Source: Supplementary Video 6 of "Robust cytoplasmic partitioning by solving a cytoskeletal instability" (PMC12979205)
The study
The authors use undiluted Xenopus laevis frog egg extract (cell-free cytoplasm with added sperm nuclei), live embryos and theory to study how microtubule asters divide cytoplasm into compartments without membranes between them.

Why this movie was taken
To examine motors and transport while neighbouring asters interact. It has five slides in sequence: (1) interphase-arrested extract with dynein inhibitor p150-cc1, 0.08 mg/ml (printed as p10-cc1), tubulin, single z slice, scale bar 150 µm; (2) inhibitor titration in interphase-arrested extract, columns are amounts, rows from top are lipids, microtubules, NLS; (3) cycling extract with dynein inhibitor; (4) cycling extract (caption; the figure legend says interphase-arrested) with an Aurora kinase B inhibitor; (5) analysis of one event: intensity plots against position x in µm for NLS (blue), lipids (magenta) and tubulin (green), images at right, kymograph below. Green is labelled tubulin; magenta is a lipid dye marking membrane organelles; cyan is GFP-NLS, marking nuclei. Slide 1 starts at 0 min; frame interval not stated.

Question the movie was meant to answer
How do asters, organelles and nuclei behave over time, with and without motor inhibition?

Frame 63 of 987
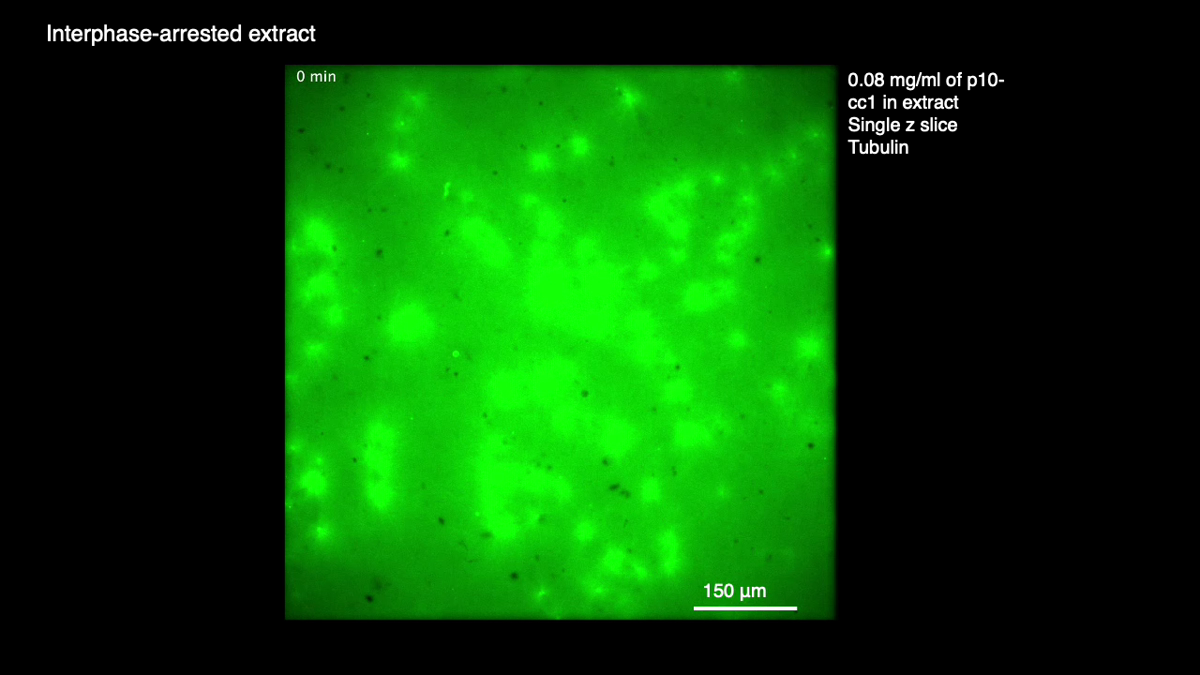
Undiluted frog egg cytoplasm is beginning to organise itself around many separate microtubule nucleation sites. The extract keeps the egg's tubulin, motors, membranes and energy supply but has no plasma membrane. In such extracts, centrosomes brought in by sperm nucleate microtubules whose plus ends grow outward, and new microtubules nucleating along the way let the aster expand over hundreds of micrometres. Dynein walks toward the minus ends, carrying organelles inward and pulling on asters through the cytoplasm. Where neighbouring asters meet, antiparallel overlaps can recruit Aurora B and other factors that trim microtubules and keep a boundary, so each aster holds its own compartment. Interphase arrest removes mitotic disassembly, leaving the asters to interact for longer. Here p150-cc1, a dynactin fragment that binds dynein and uncouples it from dynactin, tests how much of this depends on dynein.

At 0 min, tubulin is concentrated in dozens of foci, several with short radiating edges typical of young asters, set in a diffuse signal that is probably mostly unpolymerised tubulin. Some foci stand alone, while others are crowded into broad patches, so spacing is uneven from the start. No clear boundaries divide the cytoplasm yet. The broad patches could be asters already merging, or simply close neighbours blurred by out-of-focus light; one frame cannot tell.

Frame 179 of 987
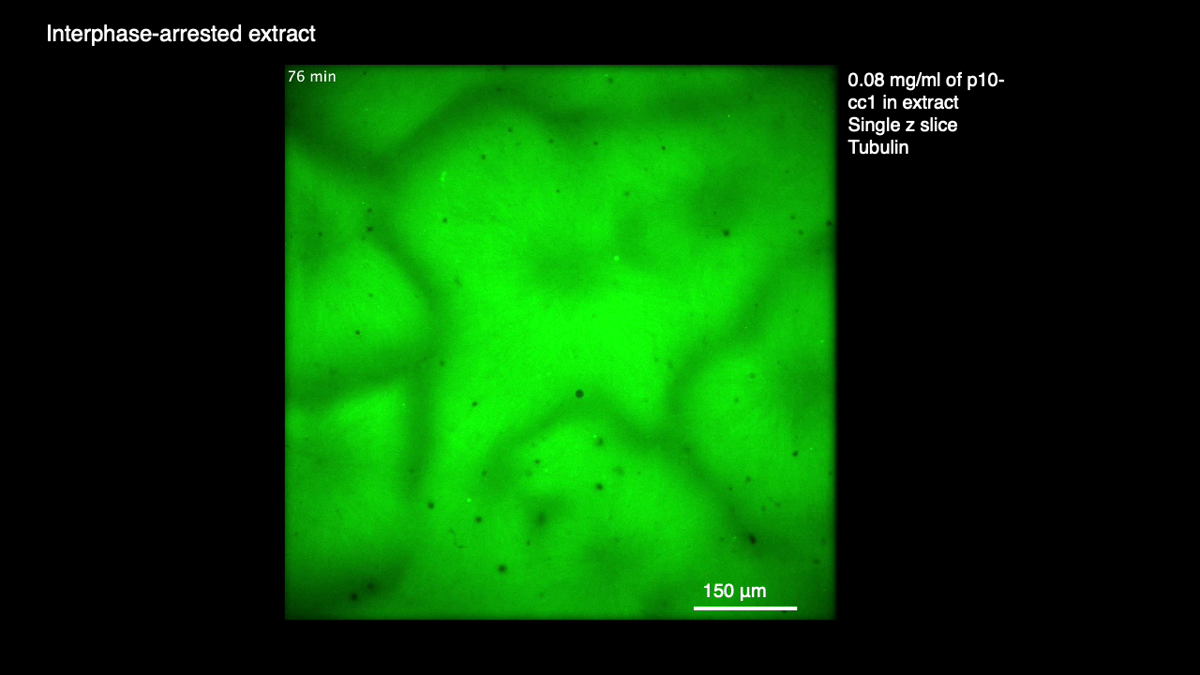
The young asters have grown into one another and pooled into a few large microtubule territories, some several hundred micrometres across. The discrete tubulin foci spread and blur within about 12 min, and most are gone by 24 min. Small tubulin-poor gaps between or within the crowded foci then fill in, while broader tubulin-poor bands form and sharpen. The band beside the left-hand foci is already clear by about 24 min and lies in an originally sparse gap, whereas the lower arch emerges clearly only around 52 min. From then on the layout changes little.

Dozens of foci thus end in far fewer compartments, suggesting that close neighbours interpenetrate and merge while more distant groups keep a boundary, perhaps through local microtubule trimming at overlaps. This dose of p150-cc1 therefore does not prevent partitioning, but residual dynein activity is possible and there is no control here. The diffuse tubulin-poor patches inside territories may be nuclei or organelle clusters excluding microtubules; tubulin alone cannot tell.

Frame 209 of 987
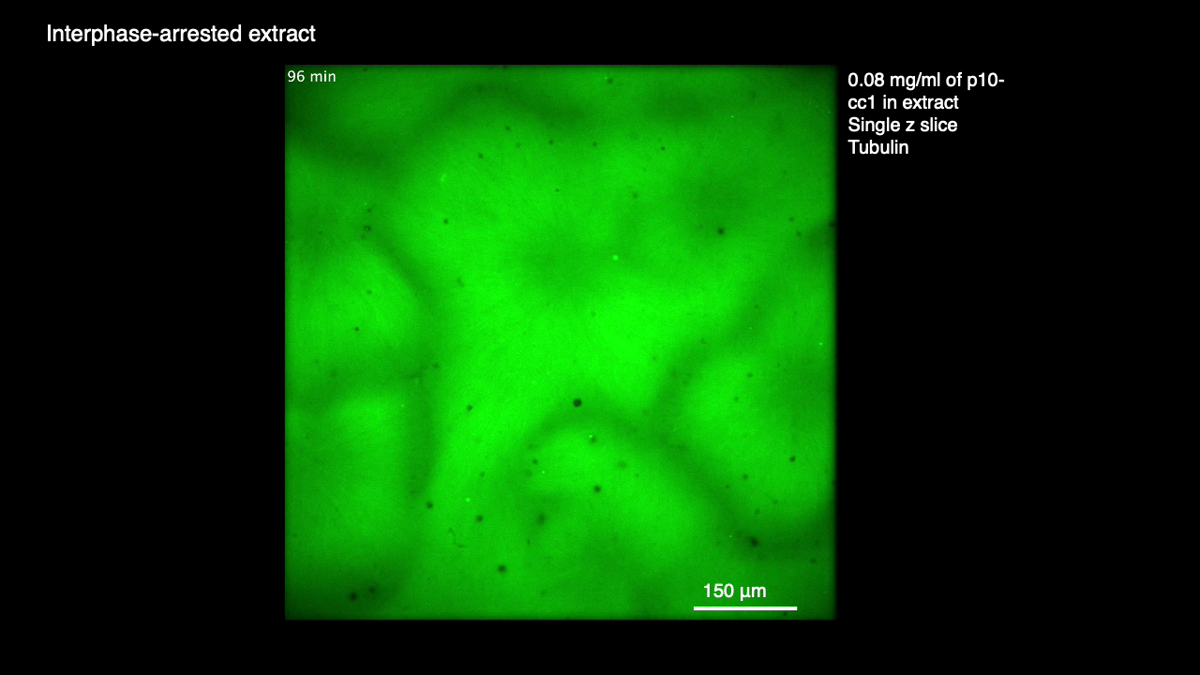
The asters hold nearly the same compartments from 76 to 96 min, but their borders are slowly drifting and some are weakening. The border over the lower compartment creeps toward that compartment by roughly 10-20 µm, less than 1 µm/min, and a dark particle beside it moves the same way. The larger central territory could be gaining ground through an imbalance in microtubule growth, but bulk cytoplasmic flow would also carry both border and particle.

The border between the two left-hand compartments gradually becomes broader and less distinct, as do parts of the upper border. Microtubules may be re-entering these depleted zones, perhaps because local trimming is weakening, though a border tilting or shifting out of the single z slice would look similar. No compartments have clearly fused.

Fine microtubule striations in the central territory now stand out and radiate around its tubulin-poor patch. This favours an aster centre there, probably occupied by a nucleus or organelles, and shows that radial order persists at this p150-cc1 dose.

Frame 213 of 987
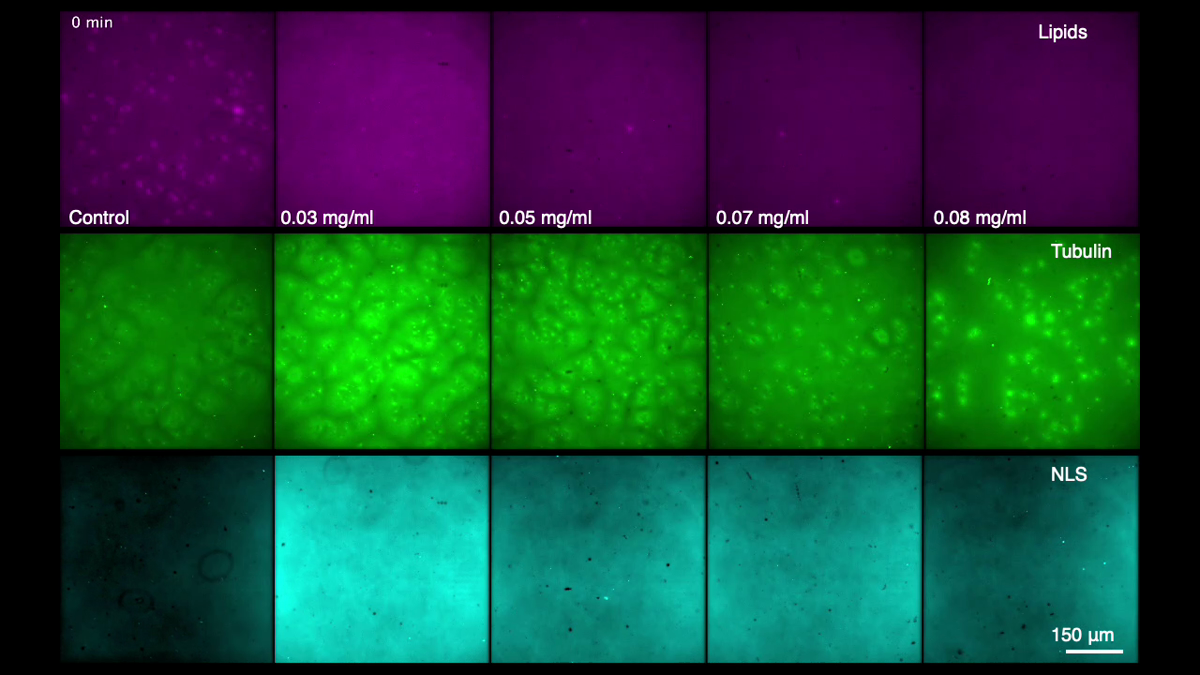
The clock returns to 0 min for an inhibitor series in interphase-arrested extract, now with the uninhibited control that the first slide lacked. The 0.08 mg/ml column is the first slide's sample shown again from its own start, so it adds lipids and nuclei but is no independent repeat. Without p150-cc1, the asters have already gathered membrane organelles into dozens of lipid clusters, and faint tubulin-poor lines outline many small compartments. At 0.03 mg/ml and above, lipids stay almost uniform apart from a few specks, even though tubulin foci are abundant. This fits dynein carrying organelles toward aster centres, with partial inhibition enough to stop or delay it.

The microtubules differ too. Asters at 0.03 and 0.05 mg/ml are crowded and separated by tubulin-poor borders, whereas those at 0.07 and especially 0.08 mg/ml are mostly discrete foci in diffuse tubulin. Dynein inhibition may slow early aster expansion, but unequal delays before imaging or different sperm numbers could do the same.

GFP-NLS remains diffuse in every sample, so no nucleus has visibly concentrated it yet. Overall brightness differs between samples and cannot be read as import.

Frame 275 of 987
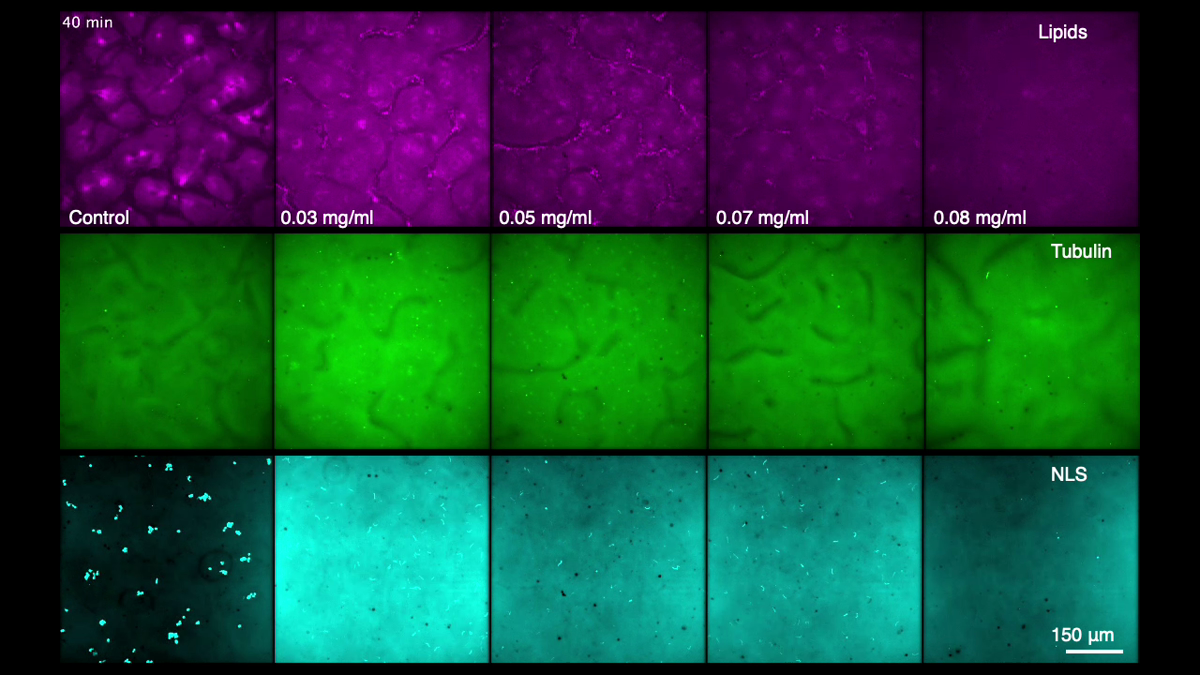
Asters lose many of their borders whether or not dynein is inhibited, but only the uninhibited ones gather membranes and nuclei strongly. In the control, lipid clusters enlarge and merge, with lipid-poor borders clear by about 8-12 min. Between about 26 and 40 min a control border disappears and bright lipid streaks extend across former compartments, as if one aster had invaded another. Nuclei first concentrate GFP-NLS at about 6-12 min, then grow and gather in groups, many in lipid-rich centres.

At 0.03-0.07 mg/ml, tubulin foci fade and borders form, then break into segments: tubulin-enclosed regions fall roughly fivefold from 8 to 40 min, against about twofold in the control. Neighbours therefore seem to join without strong dynein activity. At 0.08 mg/ml borders appear latest.

Lipids at 0.03-0.07 mg/ml gather only weakly in aster interiors. Thin lipid lines also collect along tubulin-poor borders, from about 8 min at 0.03 mg/ml and by 16 min at 0.05. Kinesins may carry membranes outward, but in other extract p150-CC1 stopped ER movement in both directions [PMC7759381], so stranded membrane is as likely; control gaps later hold scattered specks too. Nuclei become visible only at about 24-29 min and stay small, rod-like and scattered. Poor membrane delivery or delayed sperm remodelling could limit them. At 0.08 mg/ml, lipids stay nearly uniform and nuclei are barely detectable.

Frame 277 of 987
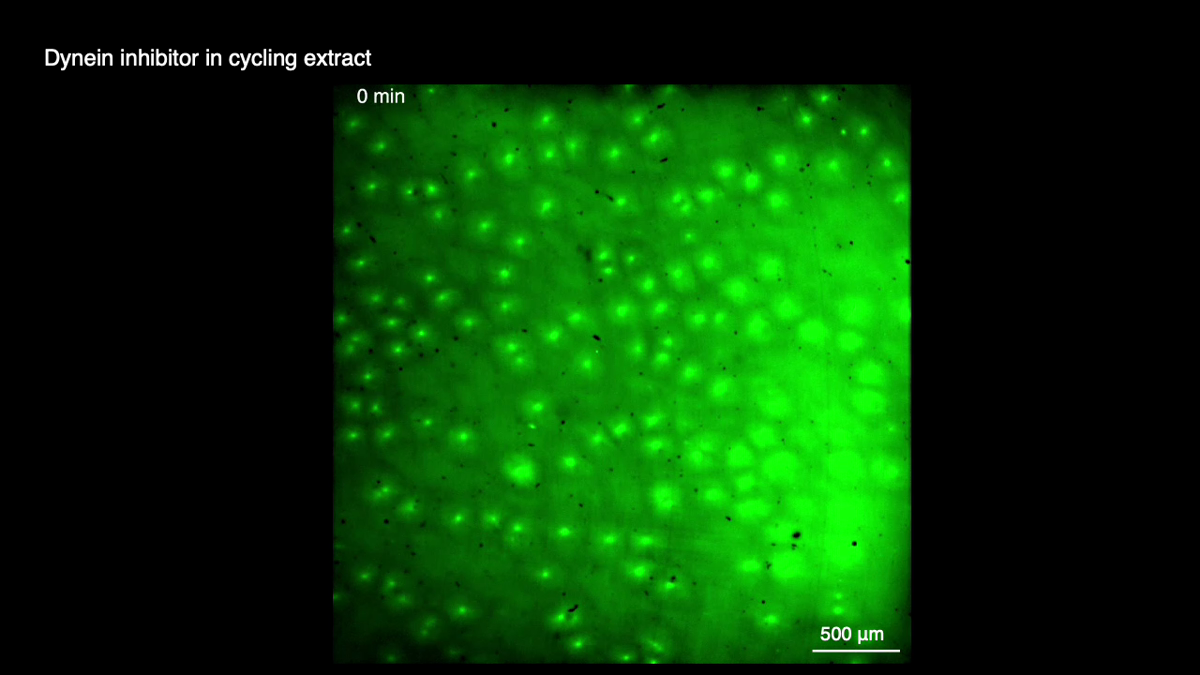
A fresh sample starts here, now in cycling extract, where Cdk1 can rise and fall, so asters should grow in interphase and be dismantled at mitosis. That lets the sample test whether dynein-inhibited asters can rebuild their compartments each cycle, which arrested extract could not show. Only tubulin is shown, so organelle transport and nuclei cannot be judged.

At 0 min more than a hundred asters already fill several millimetres of cytoplasm. Most are still separate, with narrow dimmer gaps between some close neighbours but no continuous borders. Their size is graded: compact foci under about 100 µm wide lie on one side, and broad asters approaching 200 µm on the other. The larger asters may be further into interphase growth, since cell-cycle transitions can sweep through other cycling extracts as waves. However, tubulin signal also rises and saturates on that side, so uneven illumination or sample thickness could exaggerate the gradient. Whether growth or disassembly sweeps across in the same direction will help decide.

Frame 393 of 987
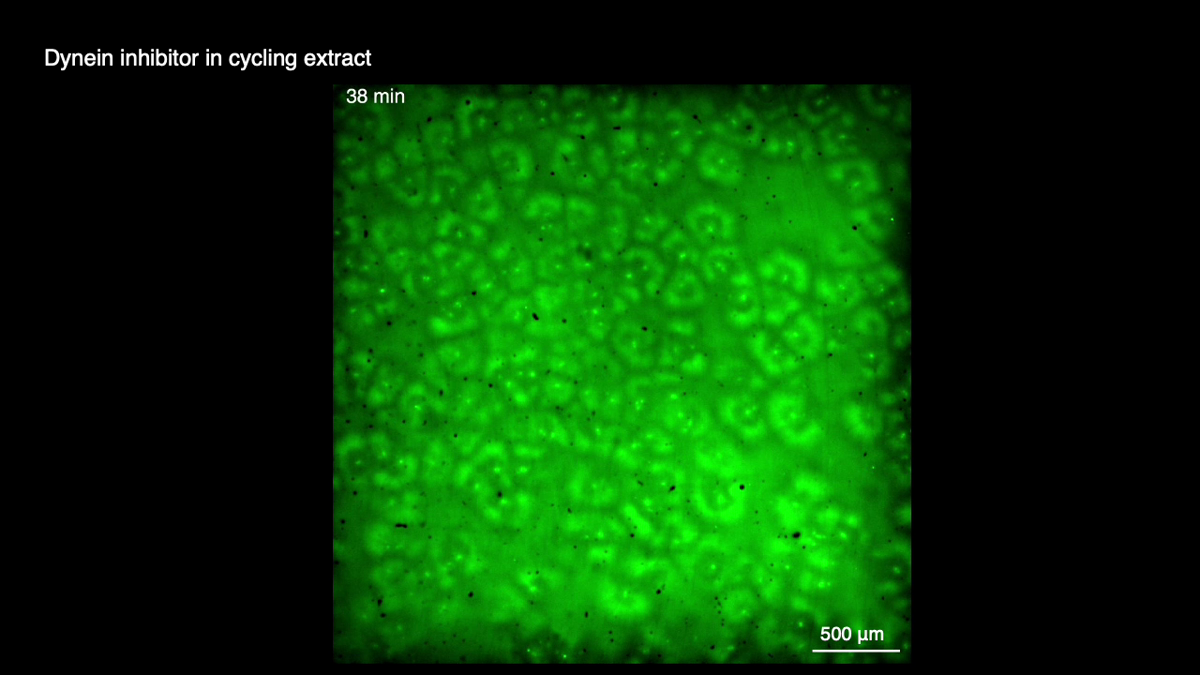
Cycling extract goes through what looks like one mitosis and then rebuilds microtubule arrays despite dynein inhibition. The interphase asters broaden modestly until about 10 min, with dark borders between the crowded ones. They then collapse into compact foci, as expected when Cdk1 destabilises long microtubules. The collapse sweeps the field: asters along the lower edge shrink by about 13 min, the upper central ones at about 15 min, and the large crowded ones on the brighter side last, at 16-17 min. Covering about 3 mm in 4 min, it is far faster than the roughly 60 µm/min of mitotic trigger waves, and resembles the nearly concerted first mitosis seen in other cycling extract [PMC7755385]; small timing differences would explain it.

Dense, sharply bounded bodies reach about 100-200 µm by 25 min. These are probably asters re-expanding at mitotic exit, because the study's uninhibited cycling extract passes through similar bodies just after its spindle stage.

From about 28 to 32 min, arrays open into rings about 200-350 µm wide, many enclosing several foci. The foci are probably duplicated, separating centrosomes, although fragments would look similar. Microtubules apparently thin inside while growing at the rim; outward sliding unopposed by dynein could contribute, but uninhibited arrays in later cycles also hold several foci around sparse centres. By 38 min, dark gaps divide adjacent rings and split some of them, so boundaries can form again, while an aster-free patch stays uniform.

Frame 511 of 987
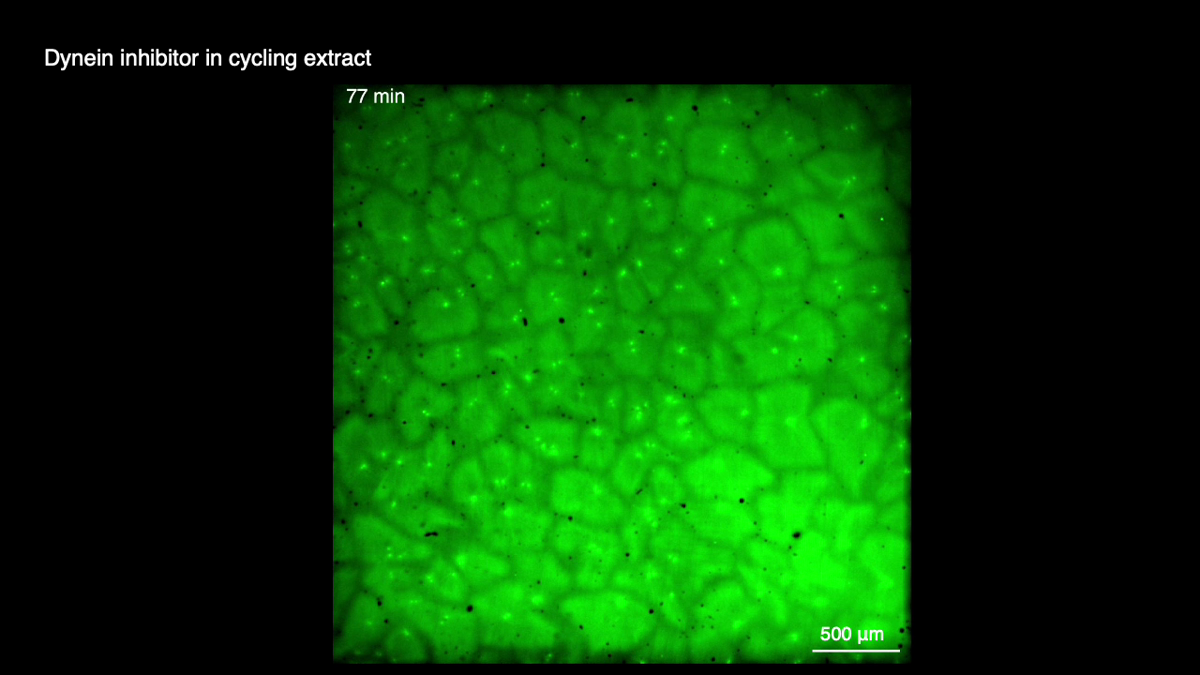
The dynein-inhibited asters rebuild a nearly complete set of compartments after the apparent mitosis, so strong dynein activity is not needed to re-partition the cytoplasm. From 38 to 51 min the hollow arrays fill in with microtubules. Some rings split into separate bodies, whereas one notched ring fills as a single compartment. Tubulin polymer seems densest around 51-58 min, when gaps of about 50-80 µm still separate the arrays.

The asters then expand into this free space. By 70 min they have also invaded the aster-free patch, and the gaps have narrowed to thin borders enclosing polygons up to about 400 µm wide. This fits outward growth halted where neighbours meet, probably by local trimming.

By 77 min the interiors have dimmed and small foci, often paired, stand out, probably separated centrosomes. Microtubules may be spreading over a larger area or thinning ahead of another mitosis; no second collapse has occurred yet.

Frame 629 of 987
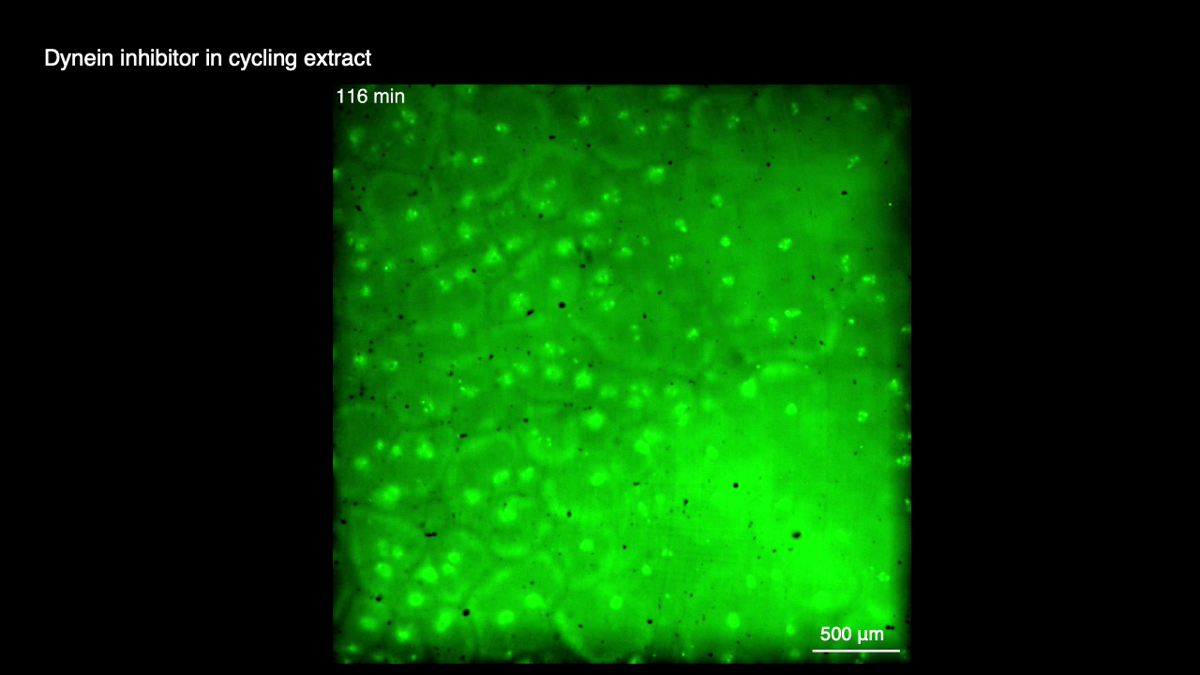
The asters are approaching a second apparent mitosis, and its dismantling starts on the opposite side of the population from the first. From 77 to 90 min the compartments hold. Between about 90 and 111 min the central foci swell to roughly 50-100 µm while microtubules stay dense along many compartment rims. Rising mitotic kinases are probably strengthening nucleation at centrosomes while destabilising long microtubules, which would leave the outermost microtubules to go last. Some internal borders fade meanwhile, leaving several foci inside one outline.

From about 112 min the brighter side loses its rims and borders, and by 116 min much of it keeps only compact foci in smooth, probably depolymerised tubulin, while the opposite side retains rims and broad foci. The asters there were the last to collapse in the first mitosis, so their early size does not show that they were ahead then; local cycle lengths probably differ. Borders vanish across about a millimetre within 4 min, still faster than the roughly 60 µm/min of mitotic trigger waves in other extract [PMC7755385], so a gradient in cell-cycle timing may contribute. On the brighter side the two collapses are about 100 min apart, but without a matched control any slowing cannot be attributed to dynein inhibition.

